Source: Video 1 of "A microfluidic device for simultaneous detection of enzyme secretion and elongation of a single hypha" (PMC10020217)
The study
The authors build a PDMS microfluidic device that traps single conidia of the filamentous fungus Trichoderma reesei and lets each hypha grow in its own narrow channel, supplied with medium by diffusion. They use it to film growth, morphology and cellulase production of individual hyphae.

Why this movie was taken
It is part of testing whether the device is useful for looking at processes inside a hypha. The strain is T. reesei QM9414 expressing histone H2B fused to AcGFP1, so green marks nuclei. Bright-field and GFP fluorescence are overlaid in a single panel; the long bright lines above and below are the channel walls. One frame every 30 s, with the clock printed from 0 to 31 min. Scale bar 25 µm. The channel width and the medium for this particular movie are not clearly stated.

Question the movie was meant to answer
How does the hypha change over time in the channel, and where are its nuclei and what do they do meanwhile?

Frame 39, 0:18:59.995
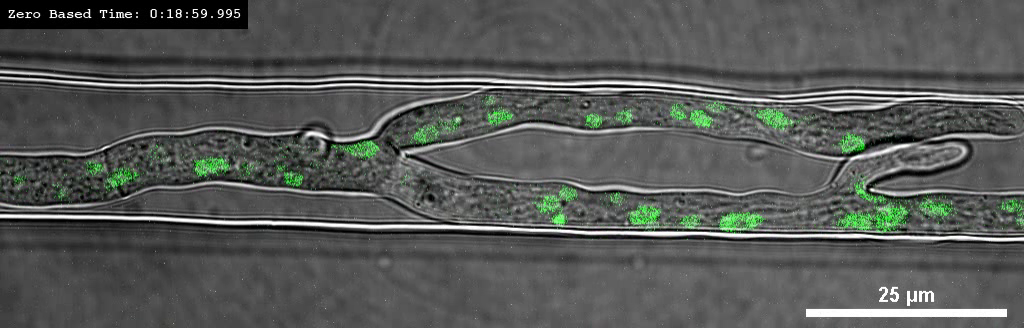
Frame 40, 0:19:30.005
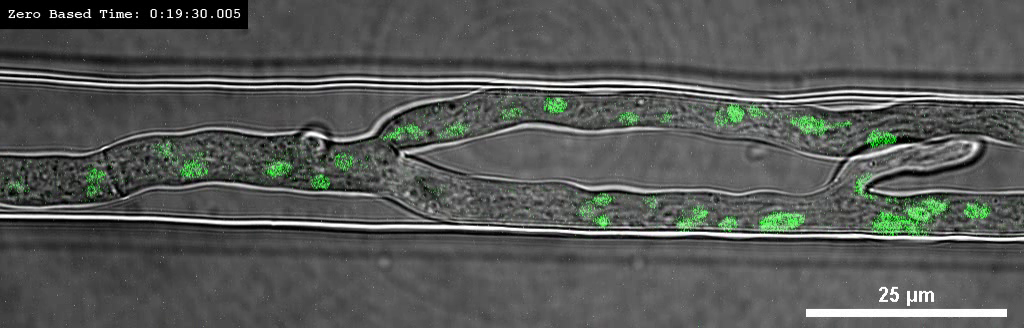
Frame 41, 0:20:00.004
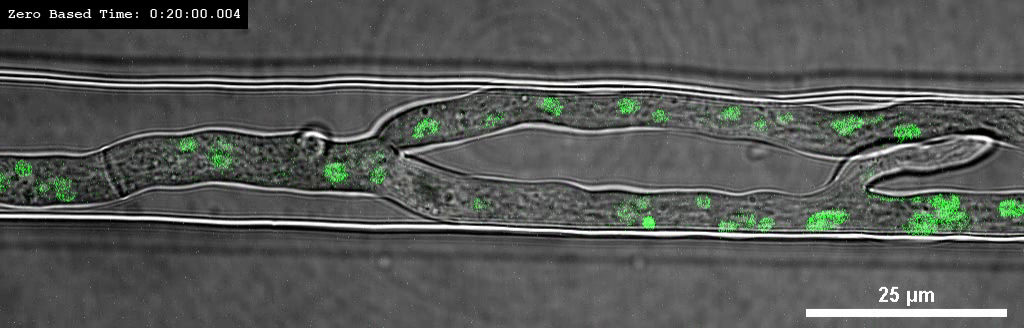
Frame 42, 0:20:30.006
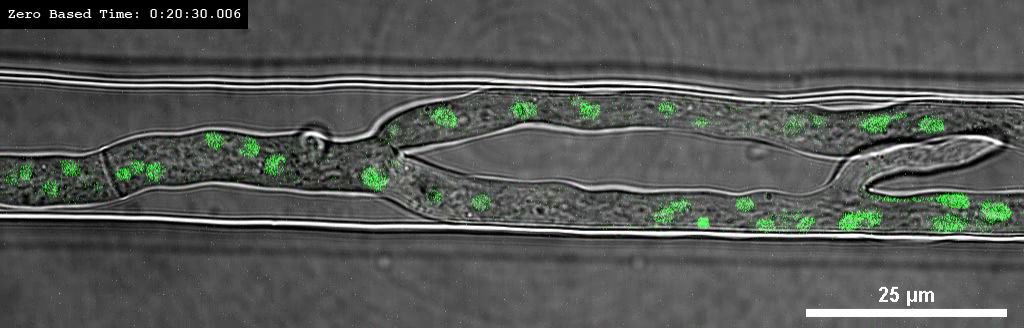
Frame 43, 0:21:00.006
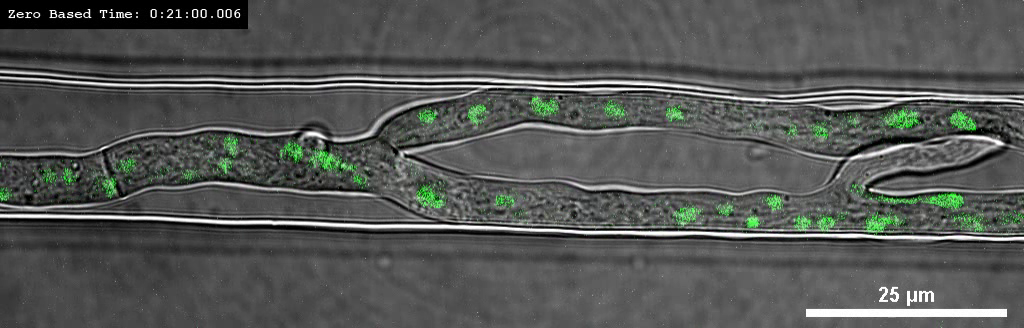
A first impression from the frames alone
One small, very compact, bright H2B body: a candidate condensed nucleus. From 19:00 to 22:30 a round signal about 1-1.5 µm across, brighter and sharper-edged than its neighbours of about 2-4 µm, travels along the main limb at roughly 6-12 µm/min. It stays compact while nearby nuclei look diffuse and irregular. At 23:00 no equally compact body is obvious at its expected place near the second fork; a fainter diffuse signal is there instead. Condensed mitotic chromatin that later relaxes, a pyknotic nucleus, or a nuclear fragment are all possible. It is the best candidate for a cell-cycle event in the movie, and my notes did not single it out. No separation into two daughters is visible.

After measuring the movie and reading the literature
A bright, compact nucleus rides the flow
In a growing mould thread, one nucleus stays more evenly bright than almost all others for three and a half minutes while it is carried along, but it gives about one nucleus' worth of signal and is not seen to divide, so there is no good evidence that it is caught in cell division.

Nuclei of Trichoderma reesei, marked by H2B-GFP, are carried along a branching hypha in this movie. The first reader picked out one compact bright body from 19:00 to 22:30 and proposed a condensed, perhaps mitotic, nucleus. No z-stack, raw intensity or spindle marker exists, so chromatin state and focus cannot be tested here.

The body is real: one object, present in 8 of 8 frames from 39 to 46, moving at 6-14 µm/min and slowing near the second fork. Its core exceeds the 95th percentile of 222 roundish nuclei in 7 of 8 frames, though the 99th in only 2, and frame 40 is ordinary. Its weakest spot contrast over eight frames is 94, against 72 for the best other chain. It is less clearly small. Its half-maximum width, 1.2-1.7 µm, matches the typical 1.5 µm; its area is below the median in 7 of 7 frames measured alone, but within the usual range. Its signal in the optical section is about one nucleus. It is not a speck or fragment.

Nothing shows division. No bar, elongation or pair of daughters was seen. The apparent relaxation at 23:00 is a dim signal at a crowded fork; loss of the object there is as possible as change in it.

Could it have been compact earlier? Compact spots occur upstream at frames 30, 31, 33 and 35, and dim signals at 36-38 could connect them. An automatic chain beat 400 of 400 shuffles, but it used other nuclei at 37-38, and 2 of 9 control starts scored higher while 2 tied. The join is therefore unproven. My hand-drawn path was partly chosen by compactness and is not independent evidence.

None of three other movies holds a spot as far above its own median, but high absolute contrast is commoner in Video 2, the movies are short, and persistence was not tested there.

The paper does not report this. Fig. S3, the only figure of this experiment, shows other times and places. The nearest paper opened describes rounded and compact moving nuclei in Neurospora mating hyphae; unsynchronised nuclei and occasional spindles are known in T. reesei.

The observation stands; the cell-cycle reading is not supported. An ordinary whole nucleus, compact and bright for reasons not tested, is most likely (65%). Mitotic condensation (15%) and lasting condensation (15%) remain open. Because focus alone does not easily explain the dense core, a real chromatin difference is not excluded. Fast z-stacks with a spindle marker would decide.

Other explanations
1. Mitotic condensation, relaxing at 22:30-23:00: about 15%. For: packing; dim start at 38 and dim diffuse signal at 47; 3.5-4 min is a plausible fungal mitosis (established knowledge, no duration was found in the papers opened); T. reesei nuclei are not mitotically synchronised (PMC4282317). Against: no bar, elongation or daughters in 8 of 8 frames by eye; loss coincides with a crowded fork; no fall in area over 40-46.
2. Pyknotic, quiescent or otherwise lastingly condensed nucleus: about 15%. For: packing over 8 frames. Against: normal FWHM and section signal; actively growing limb.
3. Fragment or histone aggregate: about 3%. Against: one-nucleus signal, normal width.
4. Noise, display artefact or debris: about 2%. Against: 8 consecutive moving detections, while neighbours in the same frames look normal.
Separate question, undecided: whether the upstream spots at 30-35 are the same nucleus or a second compact one.

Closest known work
Nearest, opened in passages: PMC8509652. Neurospora nuclei marked with H1-GFP change between ovoid and rounded, and migrating male nuclei are compact between septa. Same: compact, histone-marked moving nuclei in an ascomycete. Different: mating trichogynes, not vegetative hyphae. Left as new: only one compact nucleus in a vegetative T. reesei hypha, cause unknown.
PMC4282317 (opened): T. reesei nuclei not mitotically synchronised; no compact H2B nucleus in the passages read.
PMC12069525 (opened): mitotic spindles occasionally seen in T. reesei apical and subapical cells; tubulin, not chromatin.
PMC6095493 (opened): histone H1 and mitosis type in Aspergillus nidulans; no compact-body analysis in the passages read.
PMC10671879 (opened): no passage on condensation beyond references.
PMC6775453 (abstract only): oomycete nuclei dragged with cytoplasm. PMC3952847: not in the open collection.

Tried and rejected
Join to upstream spots, came out inconclusive: the contrast-weighted chain back to frame 27 beat 400 of 400 shuffles (1008, null maximum 884), but it ran through different, ordinary nuclei at 37-38 and skipped 36. Of 9 other starting detections in frame 39, 2 scored higher (1016), 2 tied (1008), and most reached the same upstream spots; so the shuffle test does not show identity. The extended chain to frame 22 left the 27-29 nucleus (p = 0.03).
Hand-drawn 20-frame path: 12 of the 13 highest contrasts of 595 lie on it, but 7 are the body itself and 5 are upstream points picked partly for compactness, so this is partly circular; 4 points are weak (ranks 382, 460, 548, 550). Signal falls to 5,200-7,300 at 36-38 and the 35-36 step (13.5 µm/min) is faster than two neighbours (about 8-10).
First back-tracking run failed because gaps were not allowed.
Fragment: rejected by signal. Daughters: looked for by eye, none seen. Forward successor at 47-52: none convincing. A fairly compact spot at frame 44 (876,220) and one at 46 (83,183) show that compact spots are not confined to the body.

